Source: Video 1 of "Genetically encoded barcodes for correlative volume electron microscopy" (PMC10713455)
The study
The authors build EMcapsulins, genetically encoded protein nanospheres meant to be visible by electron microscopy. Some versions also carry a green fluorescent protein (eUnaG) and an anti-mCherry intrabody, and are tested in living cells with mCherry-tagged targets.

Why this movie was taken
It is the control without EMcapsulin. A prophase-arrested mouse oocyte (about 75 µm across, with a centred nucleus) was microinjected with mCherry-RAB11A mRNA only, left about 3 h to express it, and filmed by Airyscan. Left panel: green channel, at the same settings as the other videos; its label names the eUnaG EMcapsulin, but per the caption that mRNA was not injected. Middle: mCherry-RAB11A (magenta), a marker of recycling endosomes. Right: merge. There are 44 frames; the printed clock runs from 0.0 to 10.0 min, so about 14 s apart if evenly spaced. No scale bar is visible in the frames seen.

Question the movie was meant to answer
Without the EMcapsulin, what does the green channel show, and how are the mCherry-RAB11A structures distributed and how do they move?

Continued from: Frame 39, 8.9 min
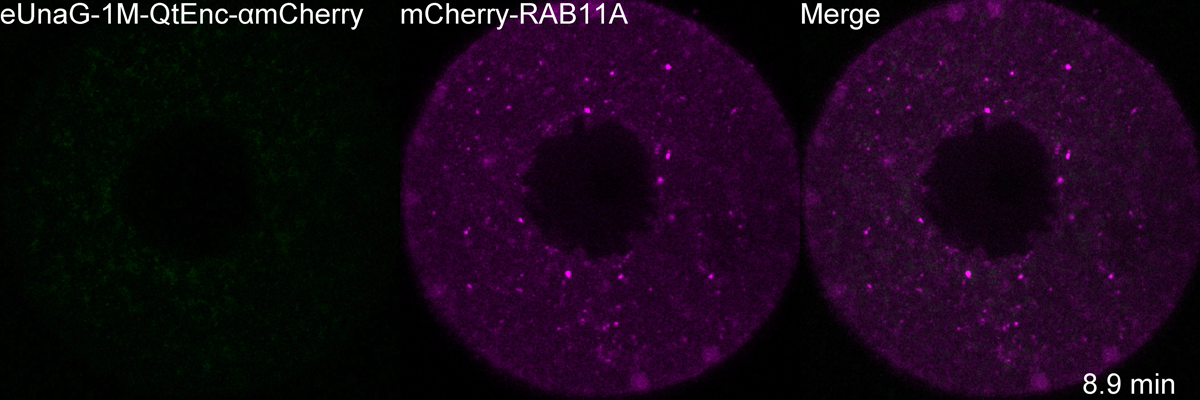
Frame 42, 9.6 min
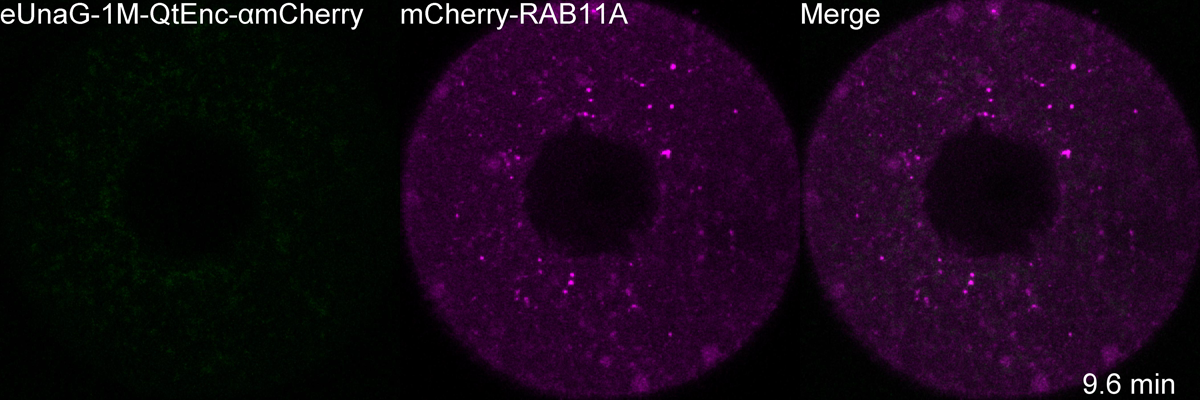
RAB11A endosomes are now arranging into short rows beside the oocyte's nucleus. At the upper pole, faint strings run along the envelope on both sides of the long-held endosome at 9.3 min. By 9.6 min that endosome is dimmer and part of a short row, with two more puncta in line away from the nucleus. Beneath the nucleus, a slow bright endosome gains companions and becomes a row of three. On one flank, two endosomes joined by a thin thread at 9.3 min are a single irregular body by 9.6 min. Shared tracks or thin tubules could explain both the rows and the thread, and the single body could be fusion or tight clustering.

The narrow nuclear lobe becomes a pointed peak just beside the polar row, while the notch beside it smooths. That makes local outward pulling likelier than a ridge left between dents, though contact remains unresolved.

Cortical patches persist, and a second deep soft patch appears above the upper pole from 9.1 min, either assembling or entering focus. The green background stays faint, echoing the brightest endosomes weakly, including the slow one beneath the nucleus.

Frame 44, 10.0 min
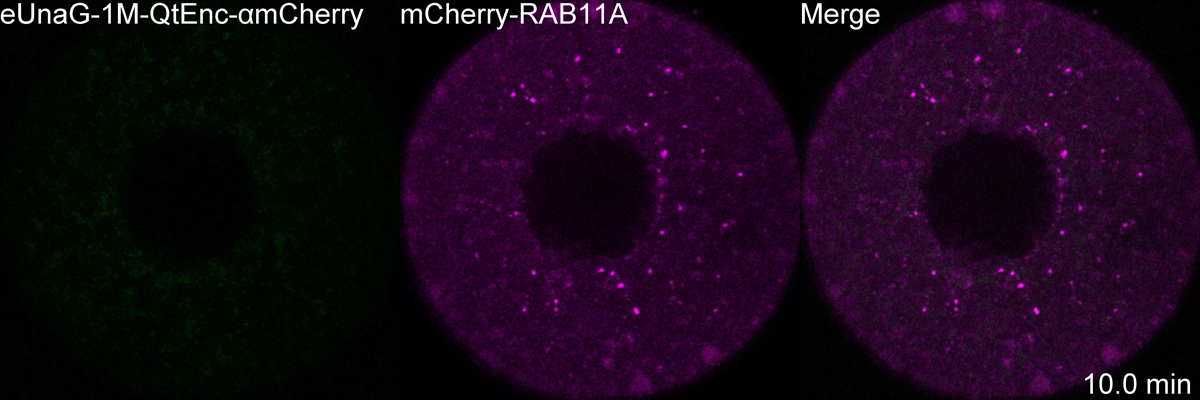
The oocyte's RAB11A endosomes redistribute again, and none of the rows seen at 9.6 min lasts. The polar row thins by 9.8 min and is gone by 10.0 min, and the three endosomes beneath the nucleus disperse. A new line of dim puncta forms along one flank, next to the irregular body that stays docked and compacts, while another row of bright endosomes appears beneath the nucleus. Carriers probably line up briefly on shared tracks or thin tubules.

The nuclear peak blunts and flattens as the polar endosomes go. This fits a pull that was released, but both could simply follow the same cytoplasmic stirring. The older deep soft patch spreads into a faint band, while the cortical patches persist.

Over 10 min without EMcapsulin, the green channel showed faint grainy background plus a weak counterpart at the brightest RAB11A endosomes, probably mCherry bleed-through. Weak green at an endosome is therefore not enough to show that EMcapsulin is bound. Most endosomes remained small and mobile, with docking, clustering and alignment that came and went, so brief grouping alone would not demonstrate crosslinking by EMcapsulin.

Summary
This prophase-arrested mouse oocyte keeps its recycling system and cytoplasm in constant motion around an intact, roughly centred nucleus, whose centre drifted only about 2.5 µm. RAB11A marks recycling endosomes; in earlier oocyte work, Spire and formin-2 built actin on these vesicles, and their myosin V-driven active diffusion positioned the prophase nucleus (PMC5021521). Here about 50 mCherry-RAB11A puncta were in the section at any time, most densely 1.5–3 µm from the nuclear envelope and sparsely near the cortex. About half of the bright ones had no match within 1.5 µm after 14 s, through movement or loss from the thin section. Others crept at about 0.1 µm/s or stayed confined for tens of seconds. Endosomes gathered temporarily at the nuclear envelope: on one flank from 0.5 to 3.0 min, at the upper pole at 5.1 min and again at 7.5–9.3 min, and along a flank at 10.0 min. A carrier on a thin thread probably moved along the envelope at 6.3–6.5 min. The envelope itself kept reshaping, with a sharp dent at 1.4 min, an angular outline at 3.3 min and several polar dents at 8.2 min. Soft cortical patches persisted throughout.

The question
Without EMcapsulin, the green channel shows faint, grainy cytoplasmic background from 0.0 to 10.0 min, probably autofluorescence, slightly stronger around the nucleus. It is not wholly blind to RAB11A: the brightest endosomes, such as the polar one at 7.5 min, carry a weak counterpart that moves with them and scales with mCherry. The mCherry-Myo5b control shows the same, so bleed-through is the likeliest cause, although endosome autofluorescence is not excluded. In the two companion RAB11A movies with EMcapsulin, green excess at puncta of matched mCherry brightness is about 7–11 times larger, so the control still separates binding from background.

Distribution is clear in this section: RAB11A is in scattered puncta concentrated around the nucleus, temporary perinuclear groups, soft patches and diffuse cytoplasmic signal, and is excluded from the nucleus. Movement is answered partly. Positions turn over quickly and some endosomes pause, but 14 s sampling in one plane leaves most tracks, speeds and fusions unresolved. This is one oocyte, and whether EMcapsulin clusters endosomes needs its companion movies.

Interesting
First, the nuclear envelope dents unevenly. Its shape is mostly forgotten within about a minute, yet the lower notch lasted minutes, and a narrow lobe at 8.9 min became a peak before flattening. In other mouse oocyte work, actin-based stirring agitates the nucleus and microtubules damp it (PMC9424315). The reshaping is certain, the driver here is not. Image envelope, actin and microtubules together, then inhibit each: actin loss should calm the envelope and microtubule loss should increase its fluctuations.

Second, RAB11A endosomes pause at the envelope and form short rows there. A filled stretch is refilled or still filled more often than average for one to two minutes; the first flank group, held about 2.5 min, shifted with the nuclear edge. Over longer times, return to the same stretch is close to what crowding predicts, so I am moderately confident of temporary docking and much less of fixed, reusable sites. Fast volumetric tracking with microtubule and actin labels, plus dynein or myosin Vb inhibition, would test this.

Third, the cortical RAB11A patches hold their places for 10 min while small endosomes turn over, and a deeper patch reappears within a few micrometres of one spot from 0.0 to 9.8 min. They could be anchored vesicle clusters or overexpression aggregates. Their persistence is clear, their identity unknown. Photobleaching, staining of endogenous RAB11A in uninjected oocytes and electron microscopy would distinguish these.

